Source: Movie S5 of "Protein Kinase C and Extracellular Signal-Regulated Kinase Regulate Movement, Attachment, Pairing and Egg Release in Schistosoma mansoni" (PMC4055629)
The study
The authors map active PKC and ERK in the parasite, then culture living adult worms with drugs that block or activate these kinases and film their behaviour for up to 96 h.

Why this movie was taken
It looks at adult male-female pairs (Belo Horizonte strain, perfused from mice) kept with the PKC inhibitor GF109203X. The label in the frames reads "1h 20µM GF109203X": time in the drug and dose, not a running clock. Worms are in RPMI 1640 medium with serum in a well of a 24-well plate, 3 to 6 pairs per well, filmed in colour through a dissecting microscope. Single panel; no stain or fluorescent marker is described, so colours are those of the worms and the lighting. The last frame supplied is darker than the first. Frame interval and scale are not given; no untreated worms are shown alongside.

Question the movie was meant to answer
What do the paired worms look like and do after 1 h in the inhibitor, and does anything about them change during the recording?

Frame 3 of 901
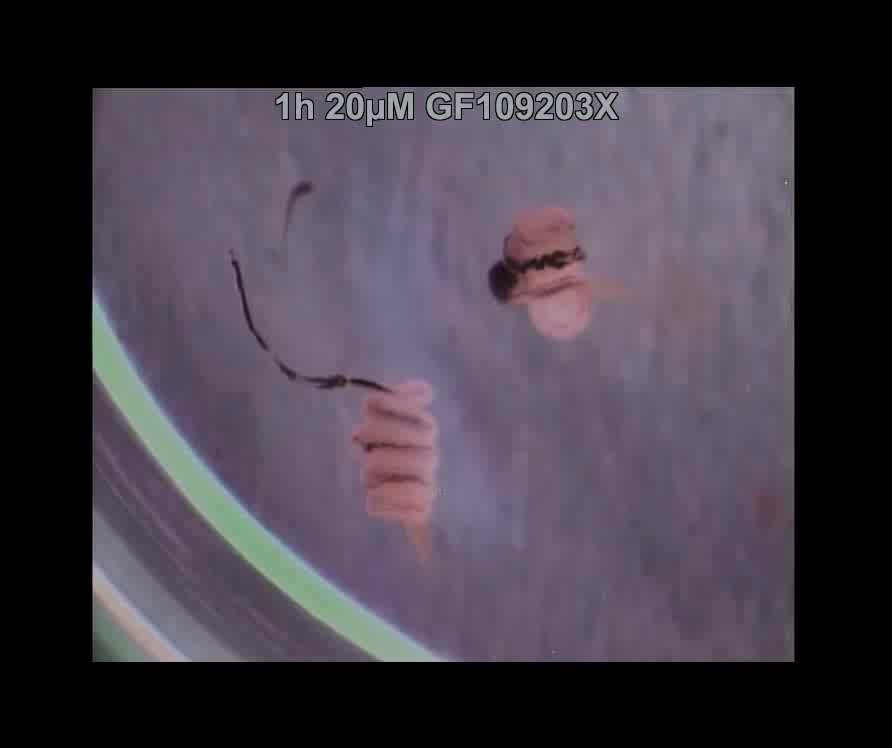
Adult *Schistosoma mansoni* live as pairs: the broader, muscular male folds his body into a ventral groove, the gynaecophoric canal, and holds the slender female there. Her blood-filled gut, packed with haemozoin from digested haemoglobin, makes her look dark against his pale body. In a healthy pair, nerves coordinate circular and longitudinal body-wall muscle so that the male bends, grips with his suckers and keeps hold of her. PKC regulates muscle contractility and neural signalling in many animals, so blocking it with GF109203X tests whether posture, attachment and pairing depend on it.

After 1 h in the drug, the two pale bodies, probably males, are wound into tight, stacked coils. In the study's separate untreated film at 1 h, the pair instead forms an open curve with only the female's front end protruding. The coils suggest sustained, unbalanced contraction of body-wall muscle, possibly of longitudinal fibres on one side. Pairing looks disturbed but not lost: one long dark female trails far outside the nearer coil, still held at one end. Her free tip is pale with a dark spot behind it, like the protruding tip of the untreated female, so this is probably her head end. In the second pair, a scalloped dark band following the coil is probably the female's gut inside her partner's canal, with a rounded dark mass beside it. A short dark smear with a fading tail lies apart; it may be shed gut pigment rather than a worm. One frame cannot show whether the worms still move.

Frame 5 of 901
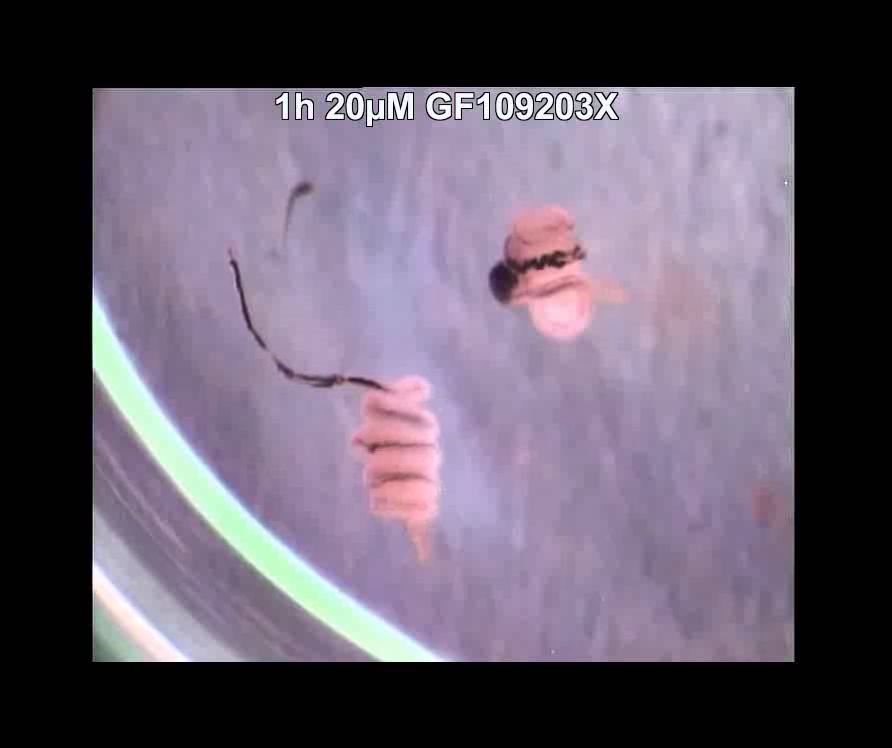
The worms hold the same posture over these two frames. Both probable males stay tightly coiled, the long female still trails from the nearer coil, and the second female remains bunched against her partner. The males look paler only because the picture brightens as the clip fades in, so this is not blanching or damage of the tegument, the worm's living outer layer.

The unchanged coils fit sustained body-wall contraction, but two frames are too few to separate that from a pause between slow movements, or from muscle that has stopped responding and left the body set in a coil. Later frames could help: waves of bending or shortening would show that nerve and muscle still work, whereas lasting stillness would favour rigid or flaccid paralysis.

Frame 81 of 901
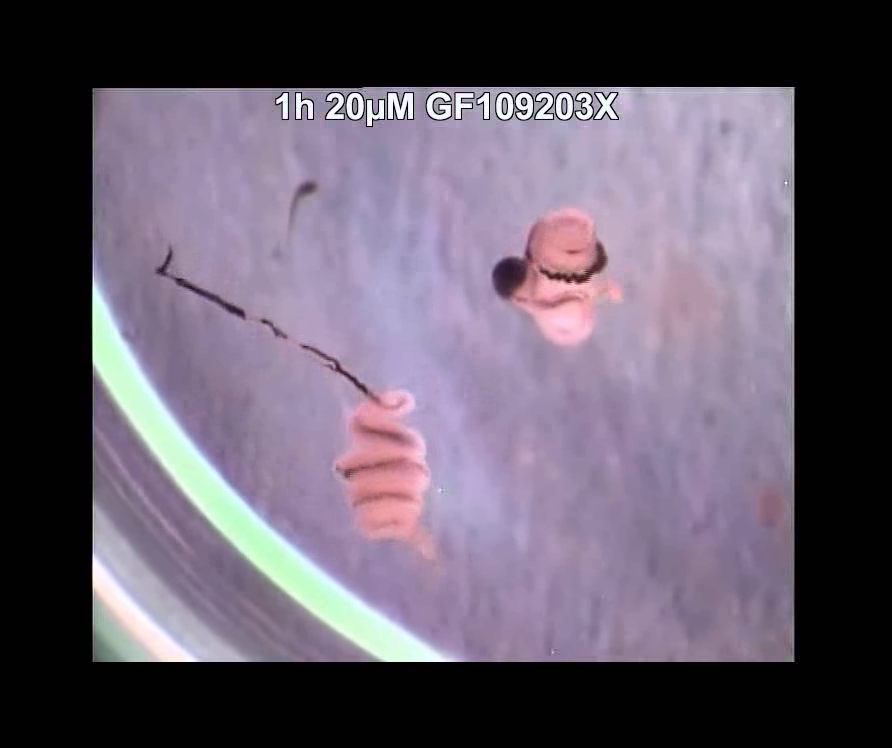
The worms are not paralysed: nerve and body-wall muscle still drive movement in both sexes, which argues against the set or flaccid coil raised earlier. The nearer male's upper turns loosen and draw apart, widest near frame 55, then pack together again, while his lower turns stay stacked throughout. This fits muscle held in sustained contraction along most of the body, with alternating contraction and relaxation surviving at one end. The second male also shifts his upper turn late in the interval, and the scalloped band of his female's gut shifts with it, as expected if she lies in his canal.

The long female straightens and reaches further from her partner, yet stays joined to him; she has either stretched or slid further out of his canal. From about frame 73 she begins to expel something: a thin dark thread appears beyond her pale free tip, where there was nothing before, and it darkens at the tip by 81. This is probably regurgitated haemozoin. Schistosomes have no anus, so spent pigment leaves through the mouth (PMC4133383), which would make the free tip her head. Pale gaps open along her dark gut as its contents move. The coils persist despite this activity, so the male's deficit looks more like poor coordination or an inability to uncoil than loss of contractility.

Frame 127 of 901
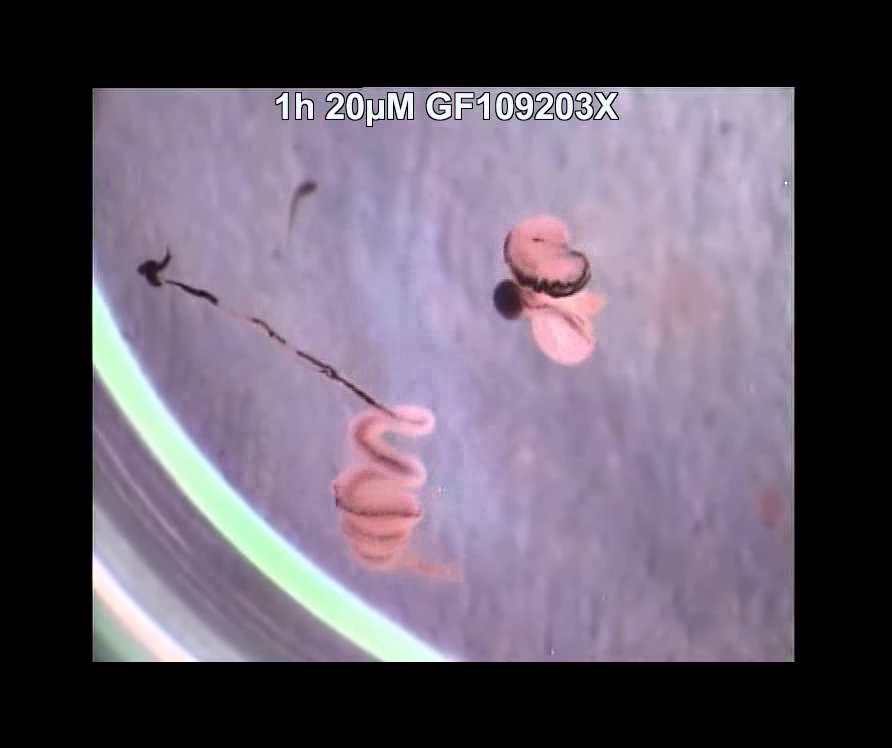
The long female keeps emptying her gut. Dark material streams from her free tip and piles up there as a small, lobed clump that more than triples in area since frame 81. Over the same interval the dark front stretch of her gut shortens by roughly a third and the pale gap behind it widens. That pairing of loss inside with gain outside fits regurgitation of haemozoin, probably driven by gut or body-wall contraction, rather than a curling of her body.

The nearer male is now partly uncoiling, so the earlier idea of an "inability to uncoil" holds only for part of his body. His upper turns slide apart steadily into an open S, and stay open, while his lower turns pack closer and the thin free end beyond them extends. Muscle at both ends can therefore still relax or elongate, while the middle remains contracted. Local loss of coordination could explain this. A dark stripe runs along the opened turns from where the female emerges, probably her body or gut lying in his canal, so pairing persists.

The second male's lower loop narrows and lengthens, then rounds up again as his upper turn tilts late in the interval, with his female's gut band following that turn. This reversible shape change shows active contraction and relaxation, but neither pair travels far.

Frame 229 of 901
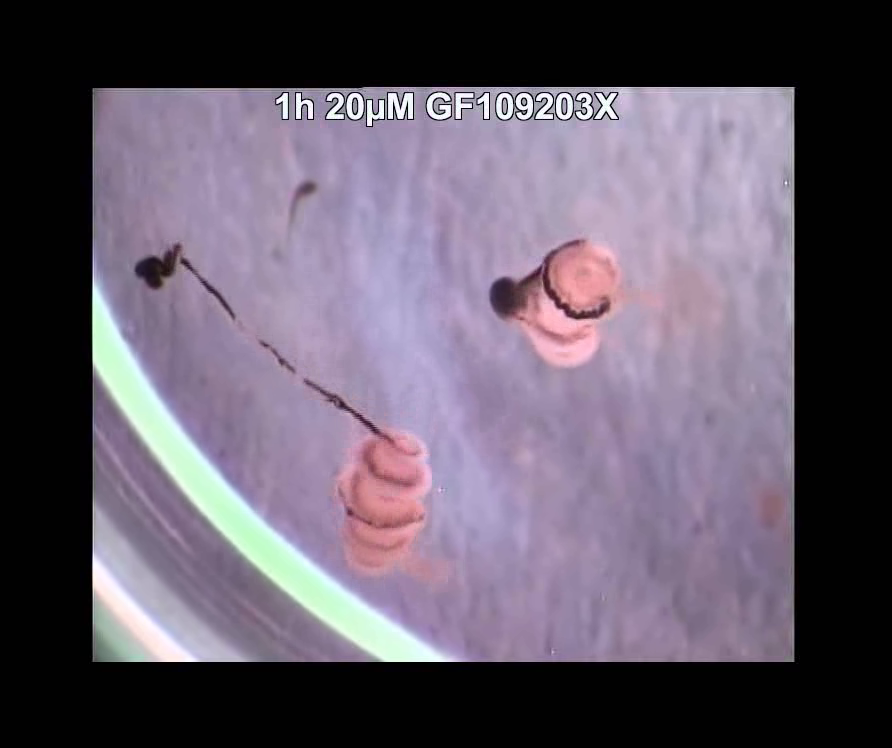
The nearer male's free-moving end contracts quickly and relaxes slowly, repeating the cycle. His open S collapses into packed turns soon after frame 144, loosens gradually until it is widest near frame 212, then snaps shut again by 229. The partial uncoiling noted at frame 127 was therefore one phase of this cycle, not lasting recovery. Longitudinal muscle probably drives each shortening, with circular muscle or hydrostatic recoil re-extending him. His lower turns stay stacked, so phasic contraction persists beside a tonically contracted region.

His shortening pulls the female's attached end with him, while her head end stays at the dark clump. She bows slightly between them, and still does not separate. The clump grows by about half, so she keeps shedding gut pigment.

The second male's upper turn pivots until its flat face shows, again without travelling. His female's gut band runs round the rim of that turn, and a dark shadow links it to the rounded mass beside him, which is probably bunched body or pigment-packed gut. Muscles still generate force in both pairs, but it yields local twitching and turning rather than locomotion.

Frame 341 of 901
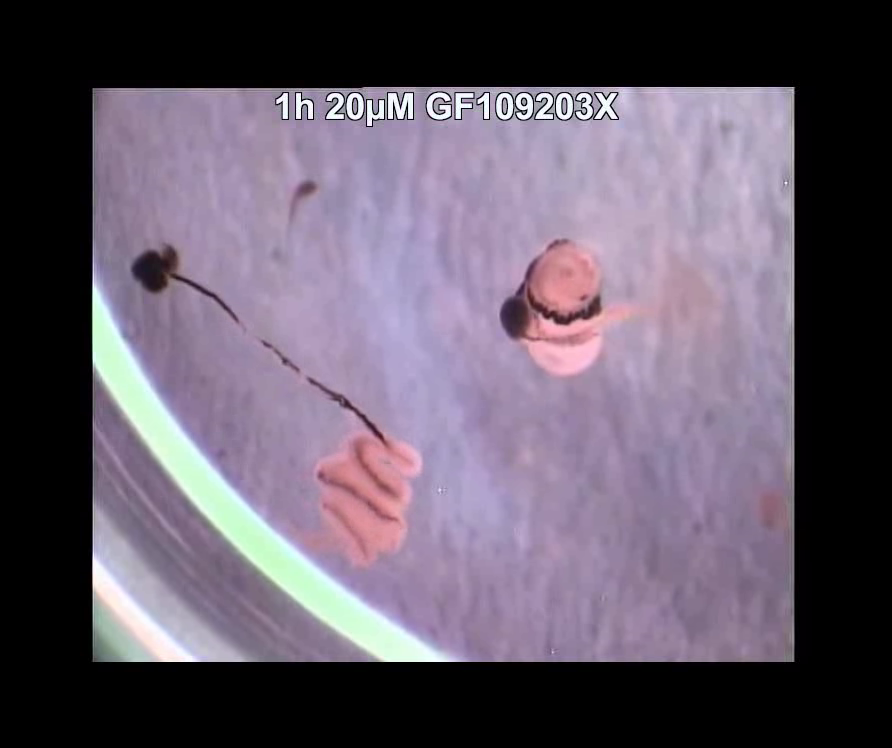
The nearer male repeats his slow-opening, fast-closing cycle, so this looks like a persistent rhythm. His turns loosen gradually to frame 304, when a wide gap opens in mid-coil, then pack and shorten by 322 and are loosening again by 341. Closures near frames 220 and 313 follow the earlier one after 144 at roughly similar spacing, which could reflect a surviving nerve rhythm or spontaneous muscle activity.

His lower turns also tilt and splay, and the thin free end sweeps round toward the well wall. This corrects my picture of a fixed lower stack: that region is strongly contracted but not locked. The female bows when he shortens and stays attached. Her head end shifts from one side of the dark clump into its middle, and the clump widens by almost half again while its edges blur. Loose pigment spreading over the well floor would look like this; a tightening worm would not.

The second male turns slowly until about frame 285, then largely holds. His female's dark mass comes against his flank, through his rotation, her shortening, or both. Neither pair uncoils fully or crawls away.

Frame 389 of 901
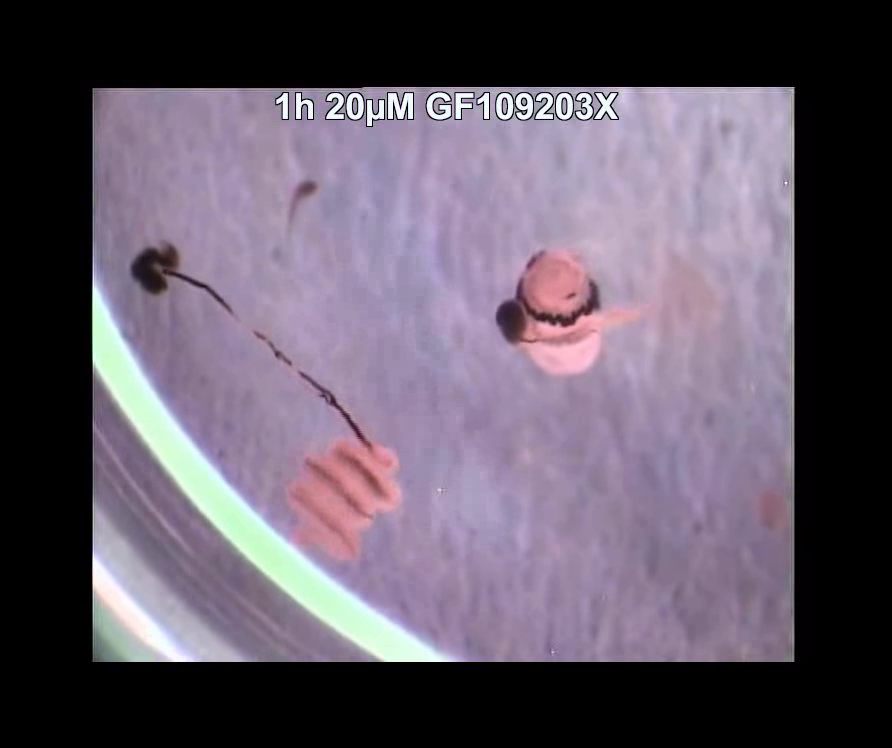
The nearer male runs through another open-and-close cycle, so the persistent rhythm holds. His upper turn rounds into a loop and lifts away from the rest by about frame 365, and near 377 his upper turns stand open in a zigzag about as far as at the opening near 304. His turns then draw together within about twelve frames, to 389, into an even zigzag stack. Contraction has swung between the two ends before; here the whole body ends up folded, fitting longitudinal muscle shortening along most of its length.

The closed coil lies slightly nearer the well wall, but this looks like a by-product of folding rather than crawling. The female's attached end swings with him while her head end stays in the pool of shed pigment, which is still growing slowly. Her exposed length hardly changes, so she is pivoting rather than being stretched or pulled free.

The second male's upper turn tilts a little further, shifting the dark scalloped band, probably his female's gut, around its rim. His slow turning has therefore not stopped, as it seemed to after 285. Both pairs stay contractile and joined, without productive locomotion.

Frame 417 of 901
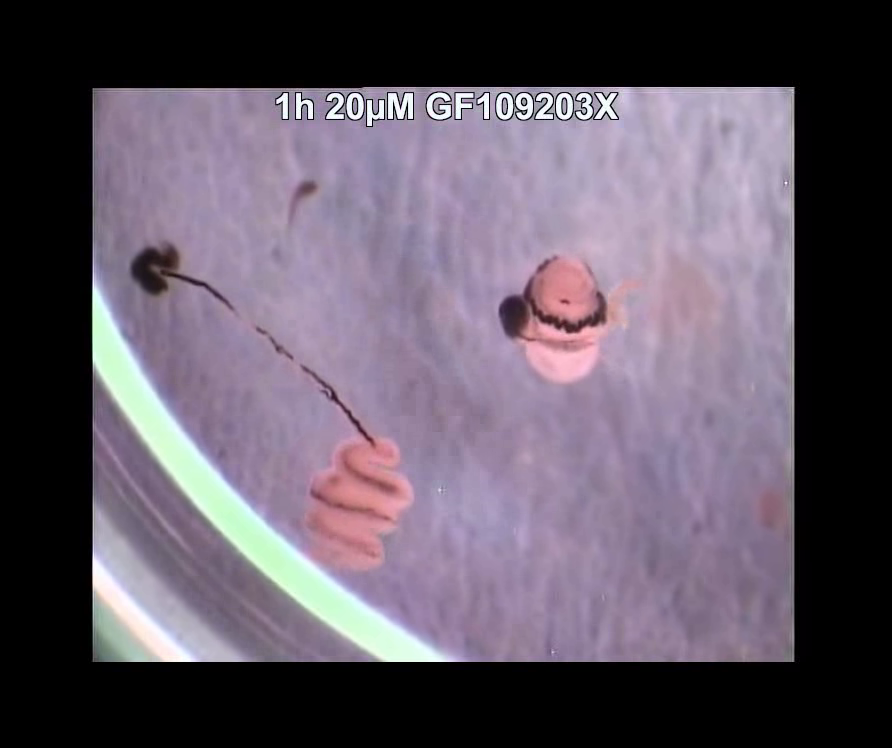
The nearer male enters the slow, relaxing phase of his cycle after the tight fold at frame 389. His stack first swings upright as a unit, mostly by frame 403, while the turns stay packed. His upper turns then loosen, and a small gap opens between the first two by 417. The coil also swings partly back from the well wall, supporting the view that its earlier approach was a by-product of folding. The long female's attachment point and her head end, still in the pool of shed pigment, barely move, so his body pivots about her without either pulling free.

The second pair also contracts locally. A thin, pale process beside the male, probably the front end of one partner, reaches outward until about 398, then bends up, shortens and curls by 417. His upper turn changes from round to domed as it tilts, and the female's dark mass becomes more oval. Nerve and muscle therefore still act at this free end, but the movement gains no visible hold and carries the pair almost nowhere.

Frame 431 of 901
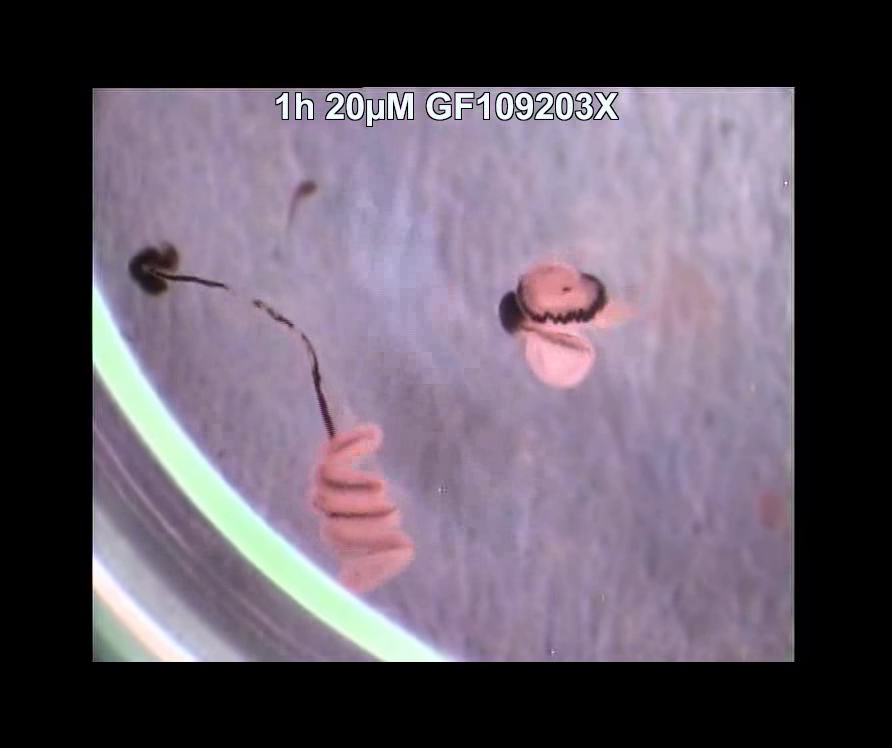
The nearer male's relaxing phase speeds up. He hardly moves until about frame 422, then by 431 his upper turn opens into a hook, his lowest turn swings out from the stack and the whole coil lengthens. Tonic contraction is probably easing at both ends while the middle turns stay packed. This happens over roughly nine frames, so my "slow opening, fast closing" pattern is not a fixed rule.

His upper end shifts toward the pool of shed pigment around the female's head, which stays put. Her exposed length barely changes, so she bows mainly because her two ends are closer together, and she remains attached. Part of her pale gut gap widens, perhaps as the contents shift.

The second male changes over the same frames: his domed upper turn flattens and broadens, a cleft opens above his lower loop, and the curled thin process extends outward again. The shared onset may be chance or a response to a common disturbance; a strong current is unlikely, because the loose pigment does not drift. Either way, both pairs remain contractile, yet gain little ground.

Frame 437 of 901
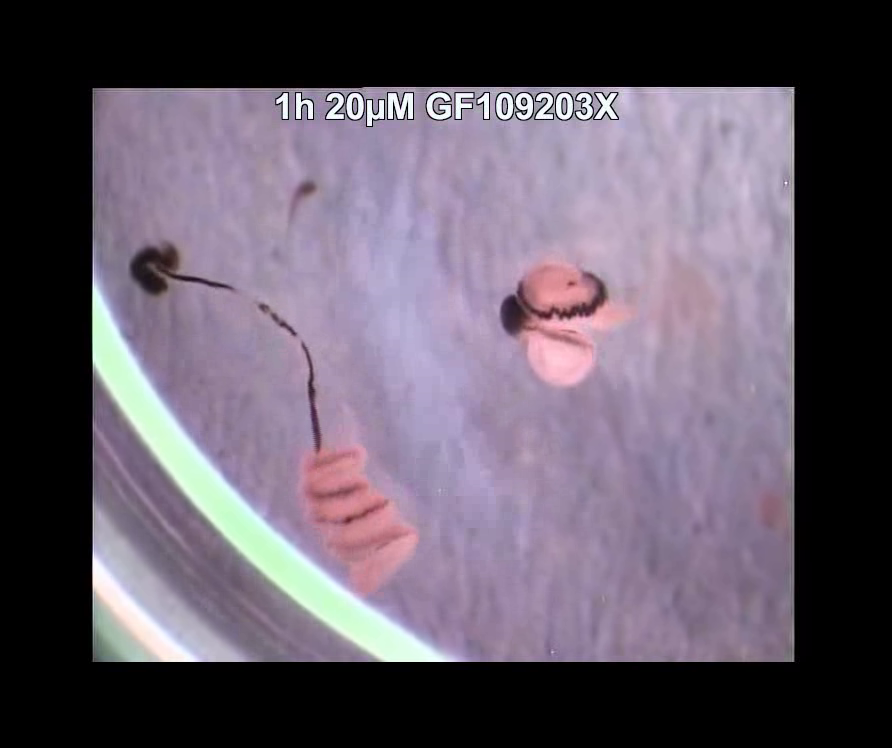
The nearer male contracts again: the upper turn that had just opened into a hook folds down onto the stack. Closure is already well under way at frame 432 and nearly complete by 435, with the last frames only flattening and tightening the turns. This brief opening therefore ends in the same rapid shortening as the earlier, slower ones, probably through longitudinal muscle on the inner side of the bend. His lowest turn stays splayed, so contraction is strongest at the end nearest his partner while the other end remains relatively relaxed.

His upper end draws back and toward the well wall, carrying the female's attachment with it. She straightens slightly between him and her head end, which stays in the pigment pool, with little change in exposed length, so the hold between them withstands the pull.

The second male changes far less, his upper turn becoming slightly more oval. The pairs do not close together, which favours separate muscle activity over a common disturbance, though it doesn't exclude one at the earlier opening.

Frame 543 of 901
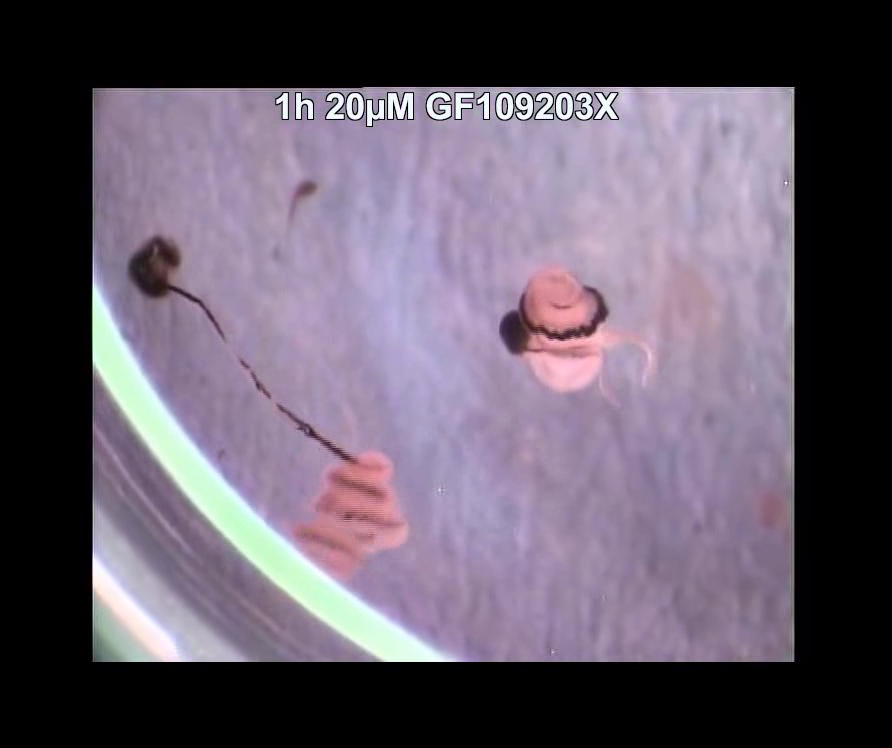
The nearer male runs another open-and-close cycle, this time with a sustained open phase. His far turn swings out first while the upper turns stay packed. By frame 472 the upper end has opened into a broad hook, staying open until about 508 before folding by 525 and tightening by 543. Opening and closing now take similar times, so muscle can relax quickly too, but his middle turns never unfold.

The long female's head is active inside her shed pigment. Between about frames 449 and 463 it pushes through to the far edge, leaving a clear patch, then draws back and settles near the opposite edge by 485. The pool keeps widening, so she is probably still regurgitating as well as stirring it. Her attachment holds. A small ring in her gut near the male may be where the two gut branches pass around the ovary. At about 465 two thin strands on its head side join into one on the male's side, as expected if her hind body lies in his canal (branches unite behind the ovary, PMC4133383).

In the second pair, the thin process gradually lengthens and hooks, and a second, finer one appears beside the lower loop. These are perhaps the front ends of both partners, still extending by muscle action. The male's upper turn domes outward, but the pair gains no ground.

